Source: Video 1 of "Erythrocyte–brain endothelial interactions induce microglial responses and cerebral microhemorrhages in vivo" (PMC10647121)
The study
The authors label mouse red blood cells with a red dye, inject them into the bloodstream of adult mice, and image the brain through a cranial window over the somatosensory cortex. They compare red blood cells treated with the oxidative stressor t-BHP with cells treated with saline (PBS), asking how each interacts with the walls of brain vessels.

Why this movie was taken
It is a control recording, made 1 h after injection of PBS-treated cells. Donor cells are from FVB/NJ mice and carry the membrane dye PKH26 (red); the host is a male Tie2-GFP mouse, whose endothelial cells, which line the vessels, express GFP (green). The mouse is under isoflurane. Single-panel, in vivo two-photon imaging, 920 nm excitation. The methods give 32 frames/s for high-resolution recordings of capillaries; whether this file keeps every frame or that speed is not stated. No clock or scale bar is visible in the frames supplied.

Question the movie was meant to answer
How do control red blood cells behave inside brain vessels 1 h after injection?

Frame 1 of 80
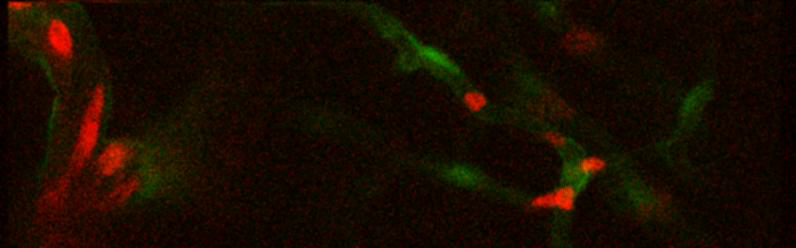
Red blood cells are being carried through a small piece of cortical microcirculation, where blood is separated from brain tissue by a single layer of endothelium. Tie2-driven GFP outlines that endothelium: two thin walls bound a wider vessel, while slender tubes join at a branch point in a capillary network. PKH26 marks only the donor red cells, so the apparently empty lumen is probably full of plasma and unlabelled host cells.

Mouse red cells are about 6 µm across, wider than many cortical capillaries. They normally pass by folding their flexible membrane, driven by the pressure gradient and barely gripping the wall. Oxidative stress can stiffen red cells and expose phosphatidylserine, which favours adhesion. This control asks whether labelled, PBS-treated cells still flow freely after an hour.

At this moment donor cells are circulating or lodged in both vessel classes. In the capillaries they sit singly and nearly span the tube, with one tapered, wedge-like cell or pair at the branch point. In the wider vessel, several lie within the lumen, one drawn out along its axis, which may reflect shear deformation, cells in file, or movement during the scan. One frame cannot separate passing from adherent cells; a cell holding its place while others pass would suggest arrest.

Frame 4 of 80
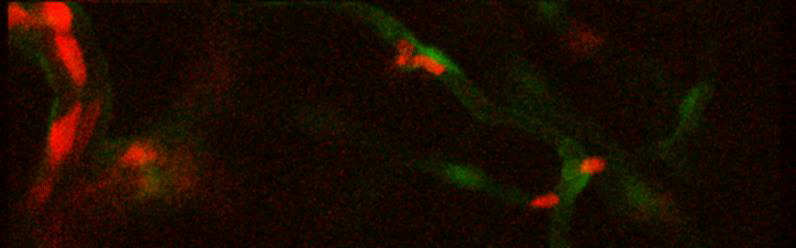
Blood is flowing through both vessel classes, and donor cells in the same capillary network now separate into movers and holders. In the wider vessel, the set of PKH26-labelled cells is replaced from one frame to the next, faster than individuals can be followed, so flow direction stays open. The upper capillary also has traffic: cells appear and vanish along it, and the one just upstream or downstream of the branch point is gone.

Two cells at the branch point keep their place and shape throughout. The earlier wedge was evidently a pair: one member left the junction while its neighbour stayed. Both holders seem to sit at the mouths of side branches, so the through-route can stay open around them. Low flow or a plug in those side branches could hold them as readily as endothelial adhesion; brief capillary stalls occur in healthy mouse cortex too. If every frame was kept at 32 frames/s, this is only about 0.1 s, too short to call arrest.

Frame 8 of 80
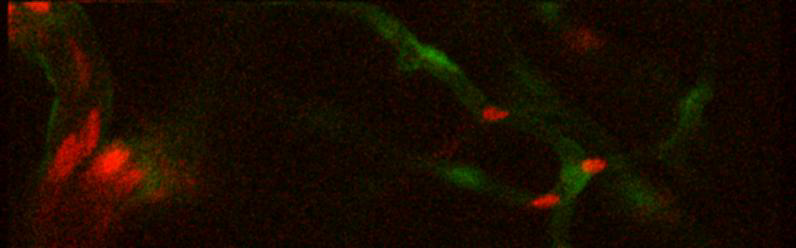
Blood keeps moving past the two held cells, which supports the idea of an open through-route around stalled side branches. A labelled cell appears in the limb below the junction, and next one lies directly against the upper holder. One frame later a cell is at the bend of the upper capillary while another, probably a second arrival, touches the same holder; it too is then gone, and a cell is again at the bend. Contact therefore neither dislodged the holder nor trapped its neighbours. Read forward, these steps fit flow from the lower limb into the upper capillary at about three to four cell lengths per frame, but two cells are few, so direction remains open.

In the wider vessel, PKH26-labelled cells arrive in irregular groups separated by nearly unlabelled blood, probably because donors are a minority mixed among host cells. None persists against its wall. A dim, out-of-focus spot elsewhere also stays put and may be a third stalled cell.

Most in-focus control cells thus pass freely, but the holders show that PBS treatment does not exclude brief stalling. Low side-branch flow, plugging and adhesion all remain possible.

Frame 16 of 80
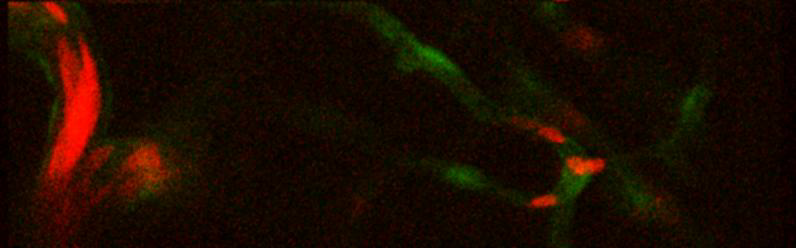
Capillary flow now has a likely direction: blood appears to enter the junction from the limb below, pass both holders and leave through the upper capillary, answering what I had left open. Two donor cells in the lower limb are followed one frame later by a similarly spaced pair, one touching the upper holder and one just beyond the junction. Elsewhere, successive positions also step away from the junction. One cell continues up the GFP-outlined capillary; another turns off at the bend into a faint branch, so this looks like a bifurcation dividing the stream.

Both holders remain in place despite this traffic, which fits side branches with little driving pressure or physical plugs, though adhesion is still possible. At 32 frames/s, they would have been watched for only about 0.5 s.

In the wider vessel, sparse traffic gives way to a dense, elongated group of PKH26-labelled cells. It is probably several cells passing together, overlapping or smeared by motion, since nothing occupied that space so fully one frame earlier.

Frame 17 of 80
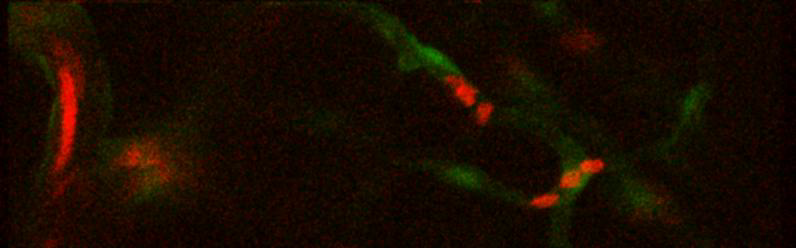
Blood is still leaving the junction through the upper capillary, and this step supports the direction I inferred. The donor cell touching the upper holder and the one just beyond the junction are probably the cells now further along that tube, since they keep a similar spacing. They have moved roughly four cell lengths in one frame; if every frame was kept at 32 frames/s, that is somewhat under 1 mm/s, within the usual range for cortical capillaries. Another labelled cell has meanwhile arrived between the two holders, presumably from the lower limb. Neither holder shifts, so the through-route remains open past them.

In the wider vessel, the dense group has largely cleared within one frame, which argues against a clot or adherent aggregate. A slender column remains beside one wall, either new cells in file or the group's trailing part, perhaps slowed by the wall. Its position alone is no evidence of adhesion; staying put would be.

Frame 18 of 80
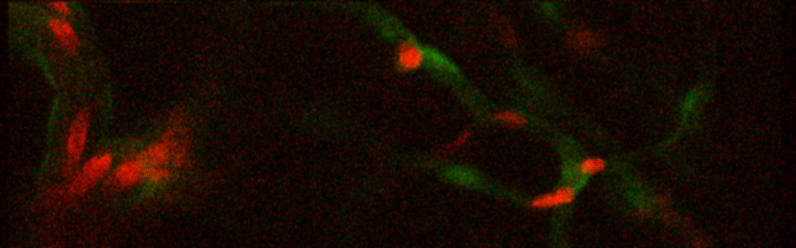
The slender column along the wall of the wider vessel has cleared in one frame, so it was a passing file of donor cells rather than an adherent layer. Separate, elongated cells replace it; one has a PKH26-bright rim and dimmer centre, as expected from membrane dye on a thin-centred red cell. An oblique file now extends between this vessel and the partly defocused GFP-lined structure beside it, suggesting that a branch joins here. Whether it feeds or drains the vessel cannot be read from this step.

Capillary flow still leaves the junction at a similar pace. The cell between the holders has probably reached the bend, while the trailing member of the earlier pair lies further along the tube and its leader has gone. A faint cell in the side branch supports a dividing stream, though its origin is unclear. Both holders remain; another cell touching the lower one makes it look longer, and that contact alone does not show trapping.

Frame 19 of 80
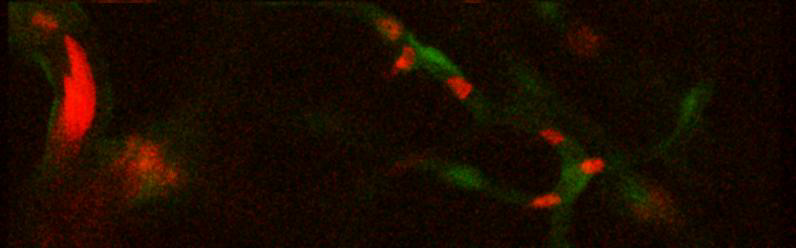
Donor cells still transit the capillary freely, and the cell that touched the lower holder in the last frame has left: the holder is short again and a cell now sits just past the junction, so that contact did not trap it. The cell at the bend has probably advanced along the upper tube. If both matches are right, they moved two to three cell lengths, less than the earlier step, perhaps because capillary flow fluctuates. Near where a cell lay in the last frame, another bulges off the side of the tube with a small tail, possibly entering a side branch or briefly slowed there. Both junction holders remain.

In the wider vessel, a long, PKH26-dense body with no dim centre replaces the separate cells. Scan motion could stretch one cell, but its brightness suggests a packed group or clump of donor cells. The oblique file has mostly gone; it may have fed this group, though the step does not show that. Only persistence would indicate adhesion.

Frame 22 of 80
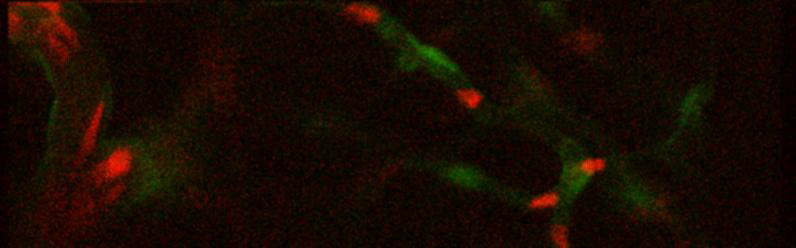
The long, PKH26-dense body clears from the wider vessel within one frame, so it was passing cargo: probably a packed group or clump of donor cells, not one stuck to the endothelium. Single, spindle-like cells follow it, each replaced in the next frame and none holding its place against the wall. A compact, bright body now sits at the mouth of the joining branch, where labelled cells recur with changing shape. That supports an active branch, but not which way it flows.

In the capillary, one donor cell can probably be followed from beside the lower holder, past the junction and up to the bend, moving about three to four cell lengths per frame. The bulge on the upper tube was occupied for at most two frames, then emptied to leave a small GFP-positive stub, so any pause at that probable branch mouth was brief. Both junction holders remain while another cell arrives from the lower limb, leaving plugging, weak branch flow and adhesion unresolved.

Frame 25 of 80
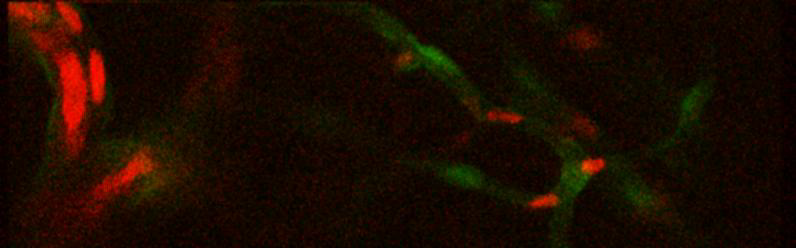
Donor cells are now being shared out among three exits downstream of the junction. The cell that was on the upper tube just past the bend reaches the bulge, spans tube and bulge as a wedge, then sits compactly inside, while only a dim PKH26 trace is left by the current frame. I earlier treated this bulge only as a possible pause site; it is now better read as a side branch that takes cells, probably sloping out of focus, with slower flow than the main tube. Another faint cell appears in the branch leaving the bend. A cell touching the upper holder has probably reached the bend one frame later, stretched as it moves. Both holders stay.

In the wider vessel, a dense group passes, then another fills the lumen. Two elongated cells lie along one wall in the last two frames with similar spacing and a small shift. They may be slow near-wall flow, a coincidental replacement or brief adhesion; the next frames should distinguish these.

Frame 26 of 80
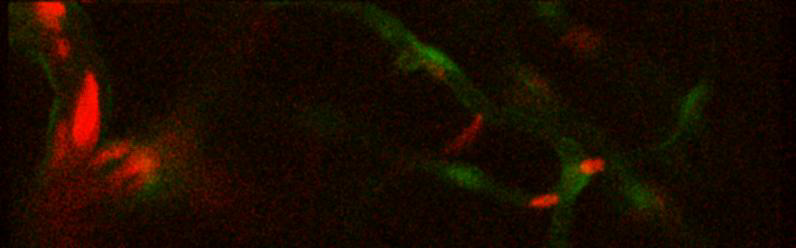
Downstream of the junction, the bend is acting as a working fork. The donor cell that reached it one frame ago is now drawn out thin inside the faint branch, its tail still at the fork. It advanced only about one to two cell lengths, less than most earlier steps, perhaps because it folds as it turns into this branch. The fainter cell ahead of it has gone, so the branch carries through-traffic. Another dim cell near the bend may instead have continued up the main tube, where a faint PKH26 trace now lies. The bulge has emptied, so its cell was not retained. Both junction holders remain, as does the defocused third candidate.

In the wider vessel, the two wall-side cells have left, which rules out lasting adhesion there; a spindle-shaped cell or tight group now passes further along the lumen. At the joining branch, two side-by-side files replace one, suggesting it is wider than a single-file capillary.

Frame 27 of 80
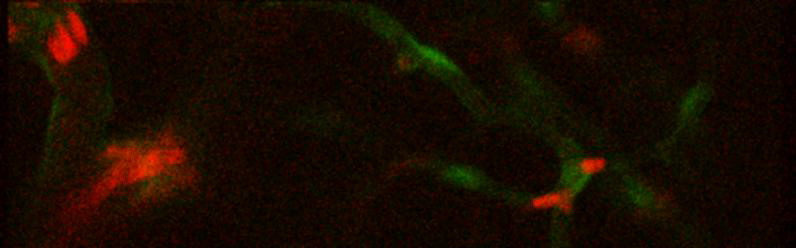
Donor cells keep moving through the bend's faint branch, which now suggests one reason why the lower holder could stay put. The cell stretched into that branch has gone, and a dim PKH26 arc lies two to three cell lengths on, probably the same cell sinking out of focus. The arc crosses the lower holder's side branch beyond its GFP-bright swelling, then curves away on its own course, while faint endothelium of the side branch continues ahead toward another swelling. If the two join at the crossing, rather than merely overlapping in depth, the side branch bridges two points of one flowing loop and may have little pressure difference to push its cell. Plugging and adhesion remain possible. Another cell now touches the lower holder; the upper one is unchanged.

The spindle-shaped body has cleared the wider vessel, leaving an unlabelled stretch of lumen behind two new side-by-side cells. A dense group fills the joining branch and slants across into the lower part of the vessel, supporting an open, multi-cell-wide connection. Whether the branch feeds or drains the vessel is still unclear.

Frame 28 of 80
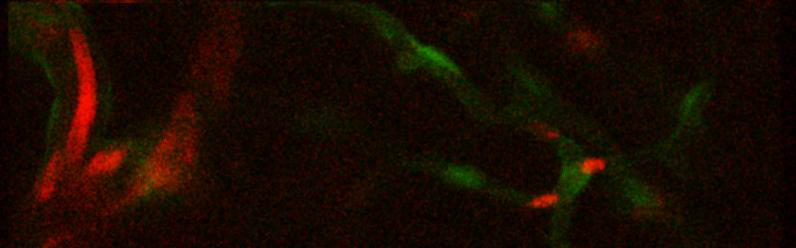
Donor cells still clear the lower holder without being caught. The cell touching it has gone, leaving the holder short again, and a slender cell now lies just past the junction in the upper capillary. If it is the same cell, it moved about three cell lengths, matching earlier steps. The dim arc at the end of the bend's branch has emptied, so that cell was not retained, but the suggested loop remains untested. Both holders stay.

In the wider vessel, a smooth PKH26 column, one cell wide and several cell lengths long, follows the curve of the lumen. It is probably a tight file of donor cells or fewer cells stretched by scan motion; a clump should be less even, and adhesion would need persistence. The joining branch's dense group has broken up, leaving a single cell with a dimmer centre at its mouth. A broad, defocused PKH26 band extends away from there, probably revealing the branch's course out of the focal plane, though not its flow direction.

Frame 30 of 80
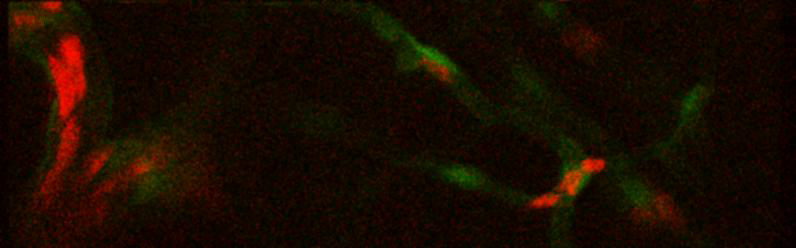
The donor cell just past the junction has taken the main tube rather than the bend's faint branch. It advances about three cell lengths to the bend, where it looks folded, then about two more to lie beside the bulge. Its rim-bright, bent outline fits a flexible membrane turning a corner. Whether it enters the bulge or continues past it is not yet clear. Another donor cell has reached the space between the holders, linking them into a three-cell chain. Earlier newcomers left such contacts, so this one is not evidence of plugging. A defocused PKH26 signal changes along a vessel beyond the upper holder, suggesting traffic at another depth.

In the wider vessel, the smooth column gives way to a forked, dense body that looks similar for two frames, while the cells below it change. It may be a slowed group or a look-alike replacement, so brief adhesion remains untested. The defocused band clears as a file appears at the joining branch's mouth, then two separate streaks replace it. That weakly suggests the branch feeds the vessel.

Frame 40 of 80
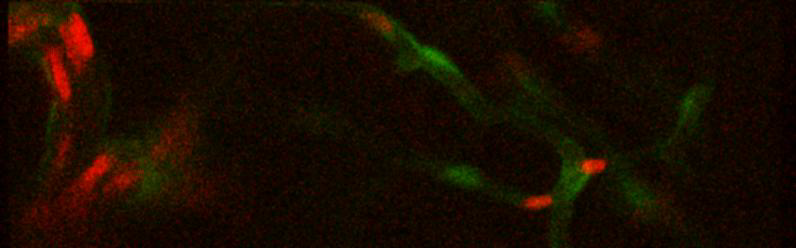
The lower holder is beginning to loosen. It kept its place for about 35 frames, roughly 1.1 s at 32 frames/s if every frame was kept, then crept about a quarter of a cell length into its side branch by the end of this interval. The first movement follows a crowded frame in which one donor cell lies between the holders and another approaches in the lower limb, close to it. A passing cell may have nudged it or briefly raised the local pressure, but the timing could be chance, since earlier contacts did not move it. No labelled cell touches it as it goes on drifting.

The three-cell chain has broken up, and the upper holder and defocused candidate remain, about 1.2 s in total. The upper holder stays fixed through both crowded and sparse traffic. Weak side-branch flow, plugging and adhesion remain possible. Donor cells enter the bulge at least twice and it empties each time, confirming it as a through-branch; another probably passes it along the main tube at the usual three cell lengths per frame.

In the wider vessel, control cells clear almost completely from the visible segment partway through, leaving both GFP-lined walls free of in-focus PKH26 before new groups arrive. The forked body in the last note was therefore moving cargo or a look-alike replacement, and no labelled cell stayed attached there.

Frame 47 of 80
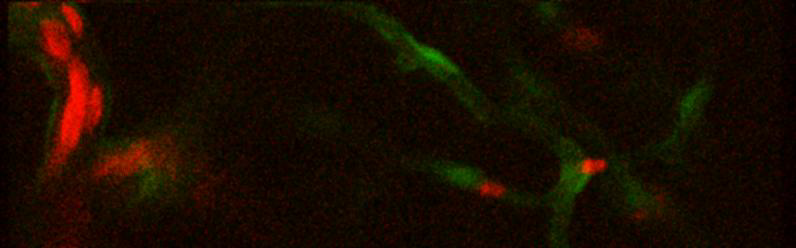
The lower holder is now travelling. Its barely perceptible creep gathers pace, and this control cell moves into its side branch, ending about two cell lengths from its old seat beside a GFP-bright swelling, probably an endothelial cell body. Through the middle of this interval it covers about a third of a cell length per frame, briefly up to half, roughly a tenth of the speed of through-traffic, and keeps its compact shape.

That rules out permanent attachment or plugging. Slow drift that builds over several frames best fits a small pressure difference across a weakly driven branch, but a plug that yields gradually or weak, reversible adhesion could look similar. No labelled cell touches it while it drifts; an unseen host cell could have pushed it.

The upper holder and the defocused candidate stay. A donor cell visits the bulge and clears, while the wider vessel nearly empties and refills with a dense group.

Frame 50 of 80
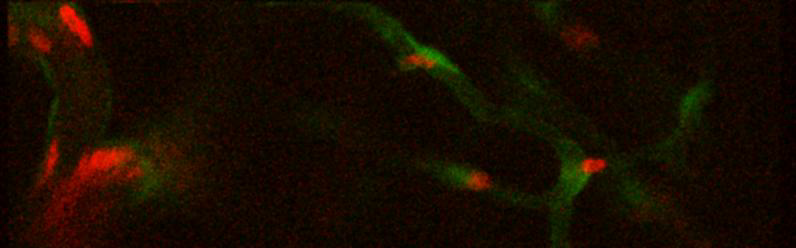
The released lower holder is still creeping along its side branch at a fifth of a cell length per frame or slightly less, a little slower than before, and now overlaps the GFP-bright swelling without stopping. This steady drift, with no fresh arrest, fits weak driving pressure better than repeated grip on the endothelium, although rolling or friction cannot be excluded.

Meanwhile one donor cell probably enters from the lower limb, passes the junction and upper holder, and reaches the bulge within two frames, about five cell lengths per step. That is faster than most earlier steps, so through-flow may have risen briefly. The upper holder and the defocused candidate have barely moved.

In the wider vessel, the dense group clears in one frame. A new stream then curves between the joining branch and the vessel's lower part while the lumen above is nearly empty. Traffic in the branch and in the upper lumen therefore rises and falls separately, as expected if they are two streams meeting at this point; this step alone does not give their direction.

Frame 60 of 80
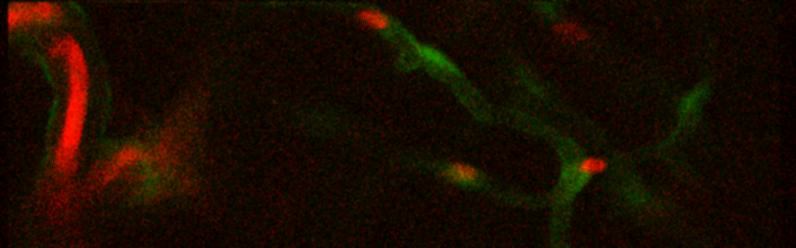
The released control cell comes to rest within the GFP-bright swelling. It advances a little under half a cell length in the first few frames of this interval, then less and less, and is essentially still by its end. Its PKH26 signal holds nearly steady, so sinking out of focus is unlikely to explain the stop. Fading driving pressure or a narrowing at a probable endothelial cell body could have halted it, and renewed wall contact remains possible.

The defocused candidate has drifted about half a cell length while the upper holder stayed fixed, so it is probably creeping too. Only the upper holder remains fully still, about 1.9 s at 32 frames/s if every frame was kept.

Through-flow carries a brief burst of donor cells, some entering the bulge or the bend's branch. The bulge empties again, and one cell remains far along the main tube.

In the wider vessel, long columns alternate with sparse blood. They are probably files or scan-stretched cells, with unlabelled fluid along the walls; none persists as an adherent layer.

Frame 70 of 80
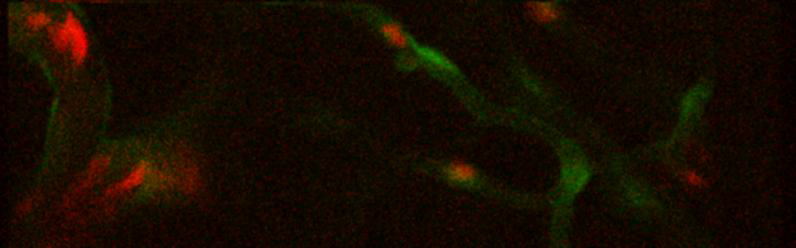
The last junction holder has let go, and its side branch is now carrying flow. Between frames 60 and 61 the upper holder leaves its mouth, with no creep beforehand; a cell that is probably the same one already lies about two and a half cell lengths into the branch, then travels on at one to two cell lengths per frame, past the GFP-bright stretch and out of view. A second donor cell follows, drawn thin in the same branch, then turns toward what may be another, deeper outlet.

So quick a departure argues against a merely undriven branch and contrasts with the lower holder's slow release. The upper holder was more likely a plug or a weakly attached cell that yielded, reopening the branch, though a rise in driving pressure could also have freed it. At 32 frames/s it held for just under 2 s.

The former lower holder has not moved measurably within the swelling, so it has stalled again. The defocused candidate creeps another cell length or so, confirming slow drift. Wider-vessel traffic still clears almost completely, with no adherent layer.

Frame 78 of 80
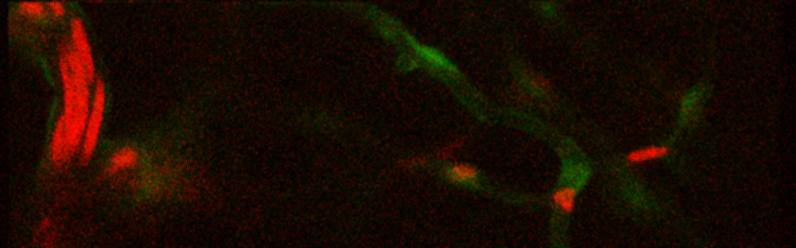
Flow is now established in the reopened side branch: a donor cell bends into its mouth, then advances nearly two cell lengths in a frame. A new cell at the junction does not lodge there.

Another cell crosses the junction, reaches the bend and stretches into the faint branch, then curves over the former lower holder's branch, beyond the swelling, and points onward. The bend's branch is therefore still carrying through-traffic close to the stalled cell, yet that cell does not respond. If the two branches join at this crossing, similar pressures at both ends could leave the holder undriven; if they only overlap in depth, a narrow segment, a trapped cell or adhesion would explain the stall equally well.

The defocused candidate has gone beyond the field edge, so all three cells first seen static have now moved. A faint cell probably crosses behind the junction in another vessel.

In the wider vessel, the lumen clears in focus, then fills with axially aligned files. One lies near the wall, but one frame is no evidence of adhesion.

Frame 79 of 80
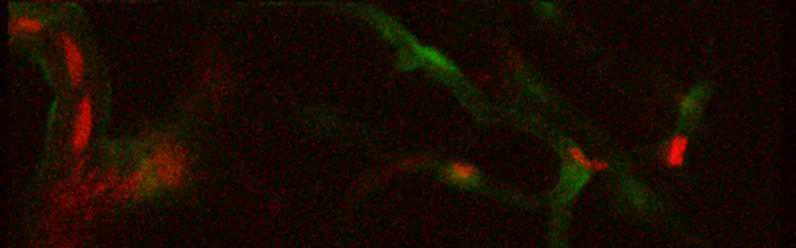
The reopened side branch is still drawing cells from the main stream. The donor cell already in it turns with the tube, moving about one cell length toward the next GFP-lined stretch. The cell that was at the junction is probably now at the branch mouth, bent between this branch and the upper capillary. It may be one flexible cell pressed over the divider while flow pulls on both sides, or two cells touching. Such brief lingering at a fork could seed a stall, but one frame cannot show that.

A dim PKH26 arc now extends beyond the former lower holder and bends away from the line of that holder's branch, probably the cell that curved past it last frame. The bend's branch thus carries its cell onward whether or not the two vessels join where they cross; the former holder remains stalled.

In the wider vessel, the dense files, including the near-wall one, give way to separate spindle-shaped cells in mid-lumen, so that file was passing, not adherent. Defocused PKH26 spans the joining branch and lower vessel, without revealing direction.

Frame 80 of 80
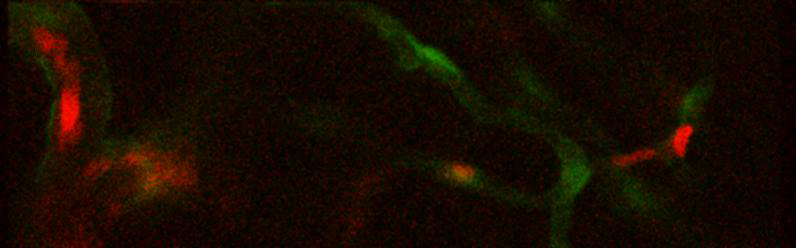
The donor cell bent over the divider has entered the reopened side branch: it is drawn out thin about one cell length in, while the upper capillary holds no labelled cell. This favours my reading of one flexible cell rather than two, and its linger ended within a frame. The cell ahead advances less than half a cell length at the turn, so the follower closes on it, perhaps because folding round the bend adds resistance.

The former lower holder remains stalled, while the dim PKH26 arc has shifted further along the bend branch's own course, fitting onward flow there.

In the wider vessel, a dense, probably multicellular body replaces the spindles, close to one wall; with no later frame, adhesion cannot be tested.

Overall, these control cells mostly pass freely. All three initial holders moved, though one stalled again. At most about 2.5 s at 32 frames/s, if every frame was kept, this shows brief, reversible capillary stalling but cannot exclude rarer or longer adhesion.

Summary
Blood pressure drives flexible red cells through an endothelial network that splits the stream at each branch. PKH26-labelled control cells mostly passed freely. Times assume every frame was kept at 32 frames/s. In the capillaries, labelled cells entered from the lower limb, crossed the junction and left along the upper tube, typically at about three cell lengths per frame (range roughly two to five), some diverting into the bulge or the bend's branch. In the wider vessel, dense groups alternated with nearly unlabelled blood and repeatedly cleared. Signal shifts along the joining branch favour flow from it into the wider vessel; flow in the vessel above was too fast to follow.

Two cells sat at side-branch mouths from the start, while a third, defocused candidate also seemed static. The lower holder began creeping around frames 36–37 (1.1 s), moved about three and a half cell lengths in all, and was still again by about frame 60 (1.9 s) within a GFP-bright swelling, where it stayed. The upper holder left abruptly between frames 60 and 61 (1.9 s), and its branch then carried cells until the end (2.5 s). The defocused candidate began drifting at about frame 50 and was gone by frame 78.

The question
The movie answers this partly. One hour after injection, control red cells still circulate, change shape at bends and forks, and mostly pass without lasting contact with the endothelium. Frames 16–19 show capillary transit and dense groups clearing the wider vessel; at frame 35 its visible segment was almost free of in-focus labelled cells, leaving no adherent layer. A few cells stalled in capillaries, but all three initial candidates moved (from frames 36–37, 60–61 and about 50), so these holds were not permanent. One stalled again for the last 0.6 s. In other work on mouse cortex, most individual capillary stalls lasted under 8 s (PMC10495839), so brief holds like these need not be pathological. The movie cannot separate adhesion from plugging or weak flow, and a few seconds in one field cannot exclude rare or longer adhesion. Alone, it cannot show any difference from t-BHP-treated cells.

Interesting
1. Stall release redirected flow. No labelled cell entered the upper holder's branch while it sat there; after it left, others did (frames 66–80). A single red cell may therefore have gated that branch, though rising pressure could have freed it. Confidence: moderate. Test: label plasma, record line-scan velocities in all limbs across many stalls, and ablate a stalled cell with a laser.

2. The two holders let go differently. The upper one left in a single frame, as a yielding plug might, whereas the lower one crept and re-stalled at a swelling (frames 36–80). Weak driving pressure, narrowing or adhesion at the swelling could explain the second. The bend's branch crosses beyond this swelling and might equalise pressure if it joins there, but the vessels may only overlap. In the companion recording of this capillary at 24 h, labelled cells run steadily through the lower branch, so it is not permanently closed. Confidence: high for the different motion, low for its cause. Test: a z-stack to see whether the branches join, flow modelling and repeat imaging of the swelling with an endothelial nuclear label.

3. Donor cells travel in dense groups. Bursts and gaps in the wider vessel may reflect uneven sharing upstream, loose aggregation or scan stretching. Confidence: high for uneven traffic, low for cause. Test: faster line scans, two donor colours and a check for clumps before injection.

